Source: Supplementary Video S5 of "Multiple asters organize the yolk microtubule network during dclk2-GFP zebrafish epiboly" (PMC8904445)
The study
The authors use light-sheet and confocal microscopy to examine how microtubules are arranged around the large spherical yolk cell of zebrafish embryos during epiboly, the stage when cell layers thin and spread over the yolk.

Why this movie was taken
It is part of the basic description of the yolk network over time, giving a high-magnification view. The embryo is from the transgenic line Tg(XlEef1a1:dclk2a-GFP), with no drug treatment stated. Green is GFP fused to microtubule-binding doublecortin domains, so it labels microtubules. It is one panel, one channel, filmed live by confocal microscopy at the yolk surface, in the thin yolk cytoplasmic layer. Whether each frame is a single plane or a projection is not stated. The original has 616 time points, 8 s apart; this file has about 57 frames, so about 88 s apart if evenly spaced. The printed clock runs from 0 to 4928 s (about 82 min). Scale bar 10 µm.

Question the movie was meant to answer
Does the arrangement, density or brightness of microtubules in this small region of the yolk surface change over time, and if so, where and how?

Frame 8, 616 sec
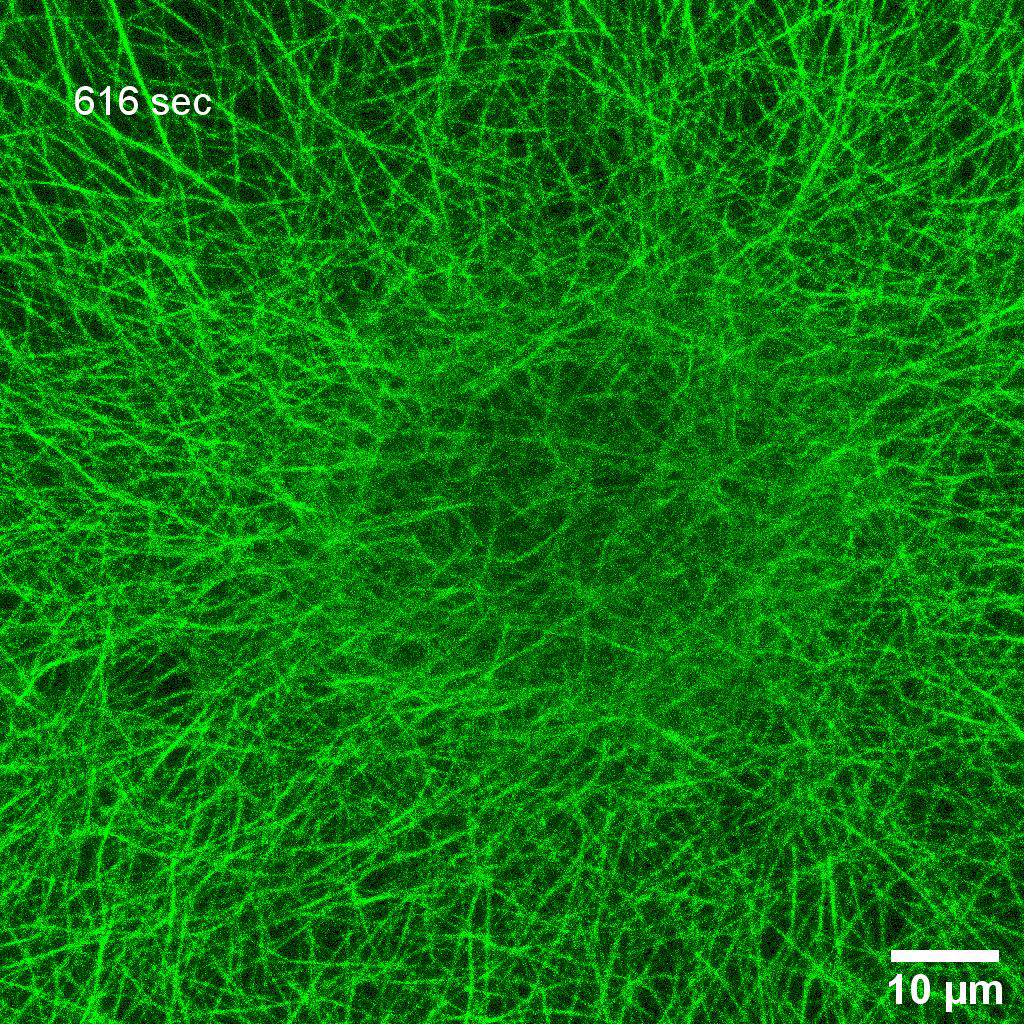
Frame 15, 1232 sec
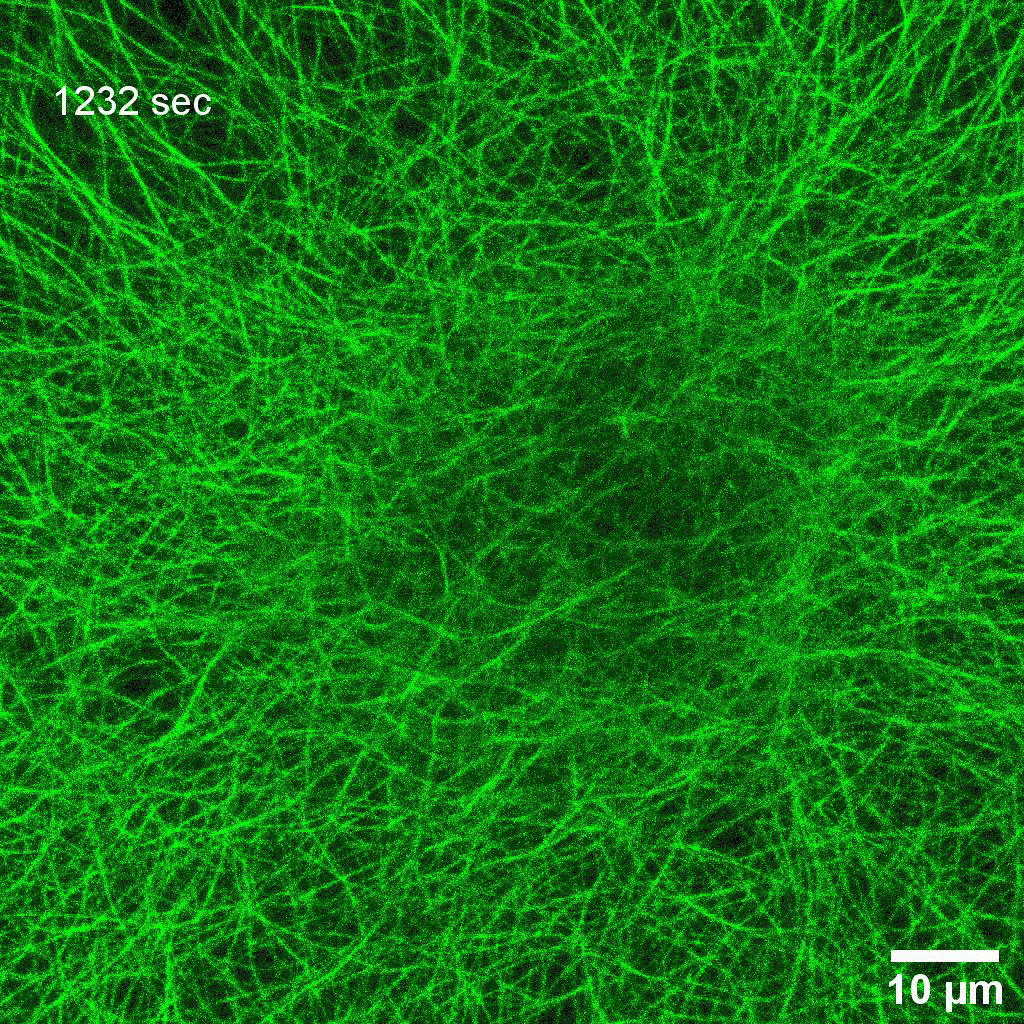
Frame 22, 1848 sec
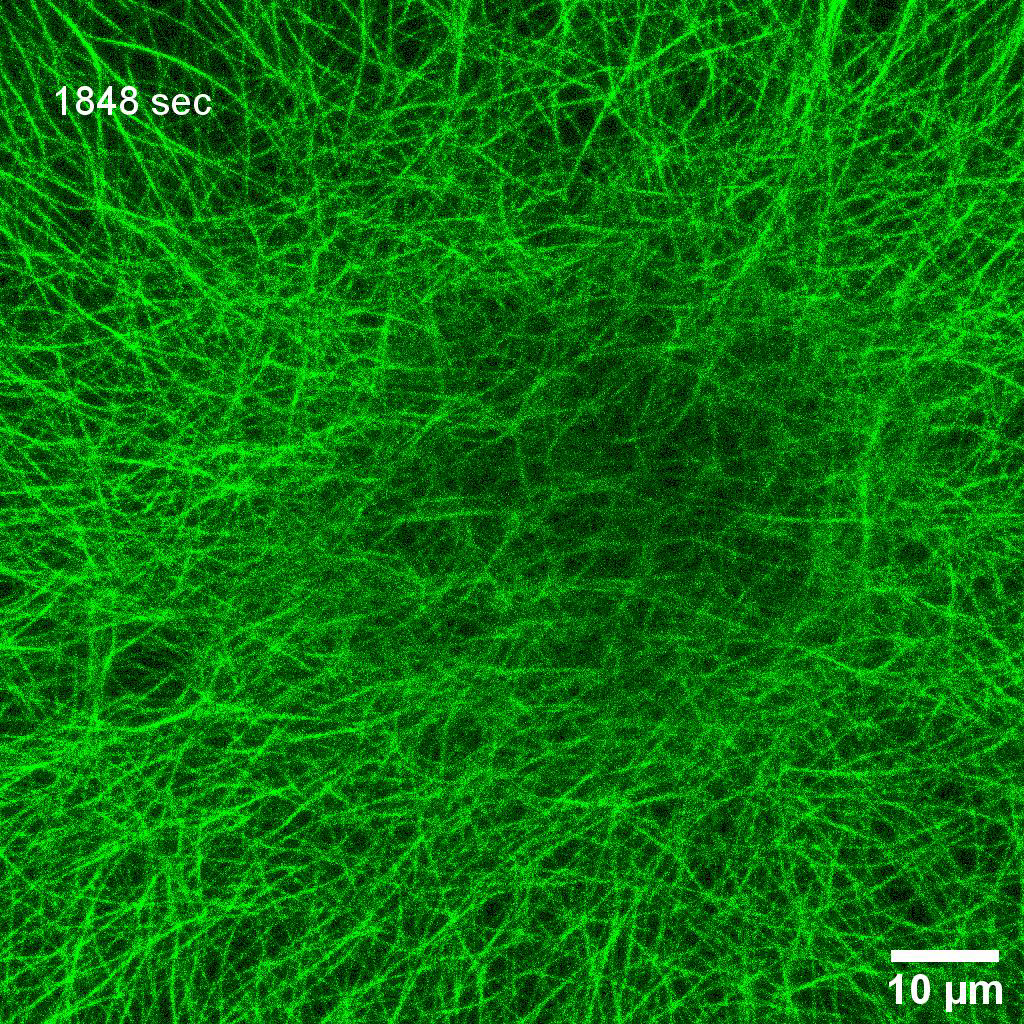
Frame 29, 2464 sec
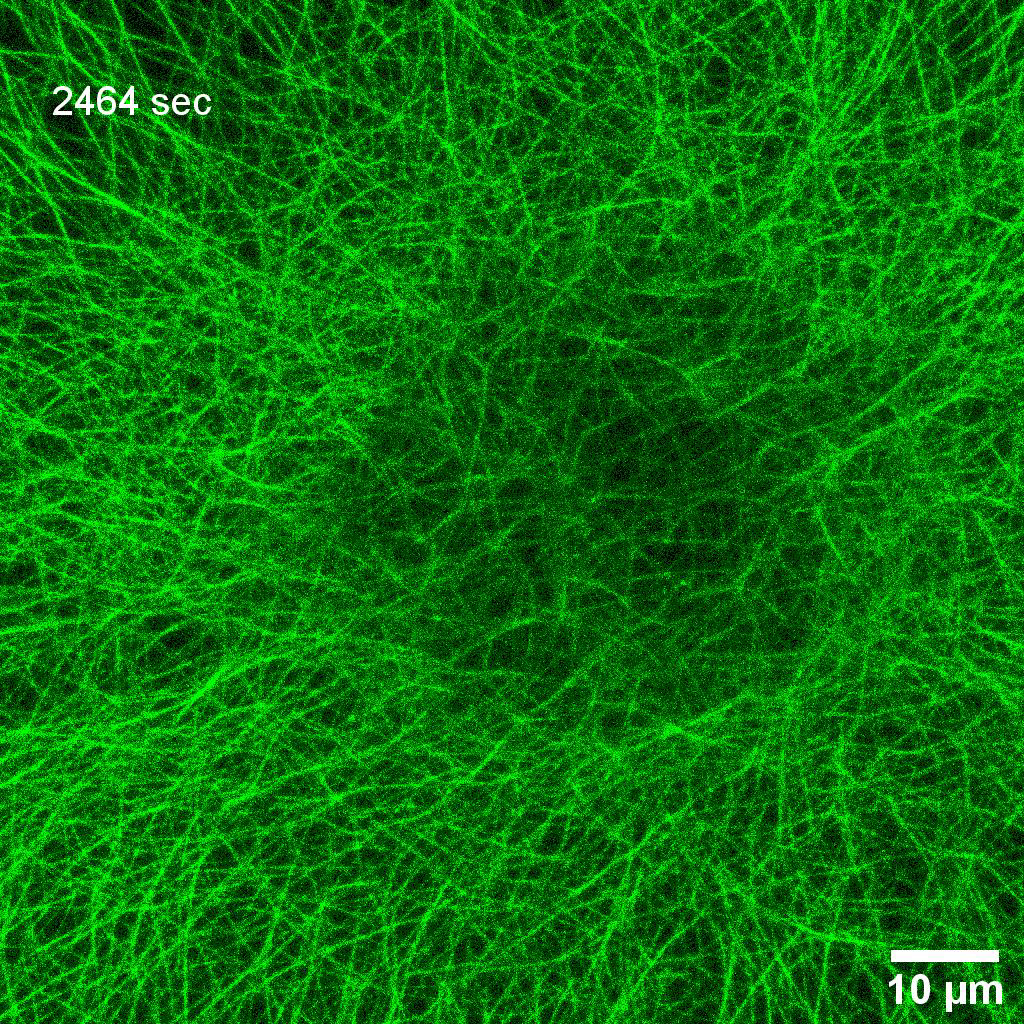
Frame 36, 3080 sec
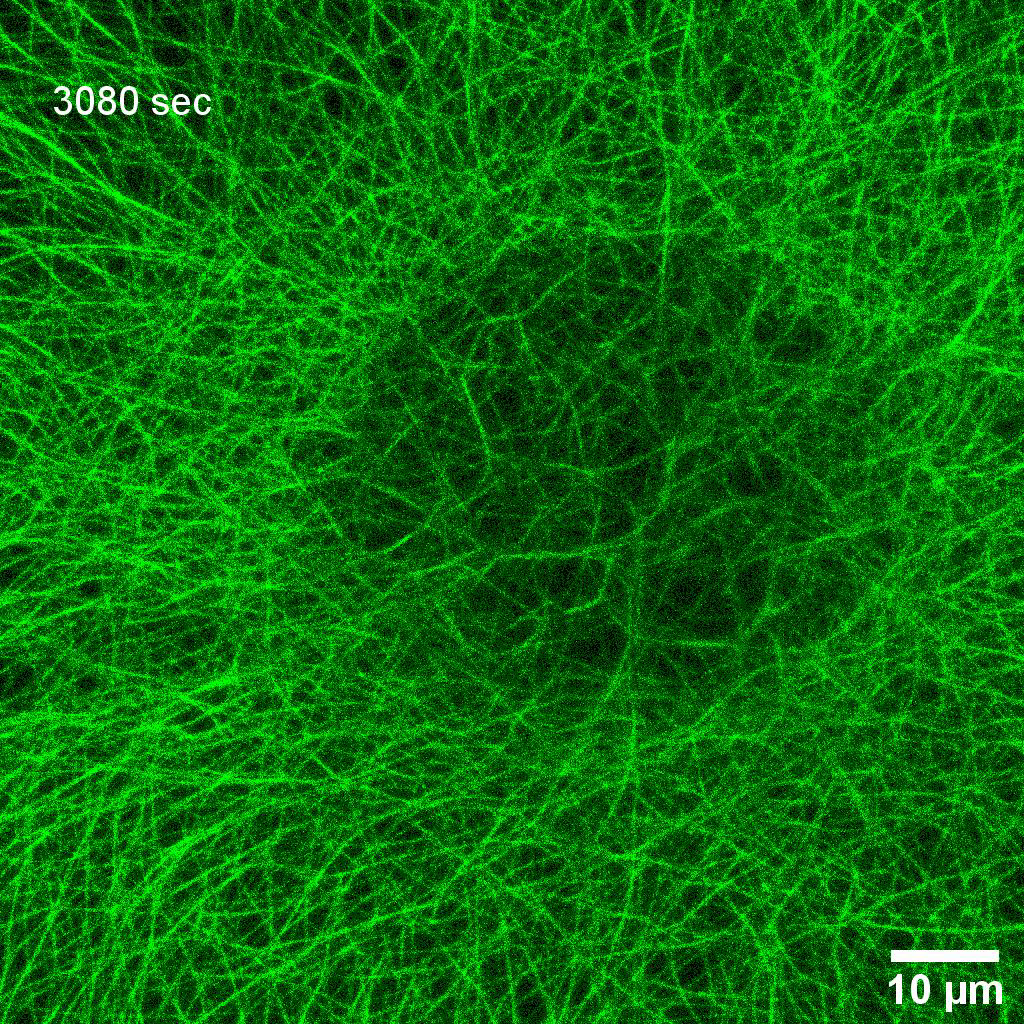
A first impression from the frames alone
A fast-changing sparse net and a slower dense network behave as two separable populations. Seen: as the patch dims, the diffuse signal between filaments falls while resolved strands stay sharp. Almost every strand inside is replaced within 88 s, whereas many surround filaments last two samples or more. Inference: the yolk cortex may contain a superficial, weakly anchored net over a dense layer, and the sinking or loss of the dense layer exposes it. A change in dynamics within one layer is the main alternative. The net may also exist under the dense surround and be hidden by it.

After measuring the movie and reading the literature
Forming yolk aster reshuffles microtubules faster than surroundings
In one forming microtubule aster on the zebrafish yolk, the microtubule pattern in the central spot changes several times faster than in the network around it, and already does so in the first 20 minutes of the movie, before most of the spot's dimming; the cause is untested.

Limits first. This is one forming aster in one embryo, in a label line that itself induces asters. No z-stack, membrane marker, plus-end marker or 8 s series is available, so depth, filament lifetime and mechanism are untested.

A round central patch of the yolk surface dims over 82 minutes, leaving a looser net. The first reader proposed that this net changes fast, the surround slowly, and that they are two stacked layers.

The speed contrast is real. After 88 s the surround keeps a correlation of about 0.65 and the patch about 0.27, against a floor of 0.165. With drift followed, the surround decays over about 270-330 s; most patch pattern goes within one sample. Reliability is similar in both places, and surround tiles degraded to patch contrast and noise still score 0.67-0.70. 'Almost every strand replaced' is too strong: some bundles persist and some strands move rather than vanish.

The timing matters. In frames 1-9 a ring 12-20 um from the centre is already fast while at or above surround brightness. So fast change is present before most dimming. But the innermost 8 um is then already about 8% dim and is the fastest part, so onset order is not shown. The patch also becomes somewhat less persistent later (ridge survival 0.20 to 0.13; zero-shift correlation 0.161 to 0.077), and the low-persistence area grows from 1987 to 2541 um2 while the dim area grows from 0 to 2500. Early low contrast predicts the patch as well as low persistence does.

I favour one spatial domain: a thicker, disordered pocket with less confined microtubules, sharpening as its inner face sinks out of focus. This is inference. Strands wandering through the focal plane could mimic it. The layered model is less likely because the patch was never slow here, and the surround's decay leaves no room for a strong hidden fast net, though a weak one, or a slow sheet below focus, is not excluded.

Formed cores in S6 agree: 3 of 3 below all 6 arms in one window, 2 of 3 in the other, with arms thicker and higher in contrast. S8 is too hazy to count. S4 shows the pocket, not dynamics.

The paper reports the disorganised dense centre, its loss of density, the depression, and two opposed EB3/MT layers. The text read does not compare core and surround dynamics.

Verdict: observation largely right but overstated; two-population layering not shown. What remains new is a modest, single-aster measurement.

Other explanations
1. First reader's model, a superficial fast net over a slow dense layer uncovered as it sinks (about 15%). FOR: asters do have two opposed MT/EB3 sheets with a sparser space between (17); floor falls while strands remain; persistence falls modestly with dimming (ridge survival 0.20 to 0.13), the direction this model predicts. AGAINST: the patch is already at 0.29 versus 0.64 outside in frames 1-15, so a slow layer was not dominating the visible pattern. Under the surround, tracked decay fits one exponential extrapolating to 0.93 at zero lag, near the 0.90 reliability; a net as strong as the patch's would be nearly half of surround variance (14.8 vs 21.3 SD) and should pull the intercept well down (inference; sensitivity not simulated, a weak fast component is not excluded). A slow inner layer below focus throughout is not excluded.
2. Optical only (about 20%, and may contribute to the best explanation): in thick cytoplasm strands leave the focal plane, or a sinking surface changes the depth sampled, with equal filament lifetimes. FOR: 88 s sampling, unknown z handling, wider search recovers some matches, persistence drifts down as the patch sinks. AGAINST: already low before most dimming. Not decidable here.
3. Faster polymerisation turnover within one layer (about 5% alone). FOR: EB3 enriched at cores. AGAINST: core EB3 is diffuse, comets mostly peripheral; authors infer nocodazole-insensitive stable microtubules.
4. Noise, bleaching, contrast, repeated frames, lateral drift (<1% as the whole effect); averaged patch correlograms peak near zero shift at 0.20 and 0.11, outside 0.61-0.64.

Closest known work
Nearest: PMC8904445 (source, opened): same movie and asters, dense disorganised centre, loss of density, depression, two opposed EB3/MT layers, EB3 and gamma-tubulin at cores. Left as new: the measured persistence contrast between core and surround, and its presence before most dimming, in 1 aster. PMC12132318 (opened by keyword): live EB3-GFP in zebrafish yolk, longer polymerisation tracks and acetylated bundles in dchs mutants; no aster and no core/surround comparison in the passages read. PMC7112953 (opened by keyword): fly oocyte, cortically anchored microtubules and kinesin-driven sliding; general theme only. PMC12912265, PMC8896832, PMC12582565, PMC5207775: openings only, not opened; related in kind.

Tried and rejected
Noise/contrast: rejected by reliability and degraded-surround controls. Duplicate frames: none. Lateral drift or coherent flow: wide search and averaged correlograms do not restore correlation. A strong fast net under the surround: not seen in tracked decay, weak one not excluded. Fast state starting with dimming: rejected for the ring at 12-20 um, undecided for the already slightly dim centre. My own earlier wording that patch speed 'does not change' and that the zone is constant was withdrawn: both drift modestly. Unique prediction of the site by persistence: rejected, contrast does as well. S8 set aside for haze. One analysis returned no output and was rerun in parts. Literature searches 32 and 33 found nothing closer.

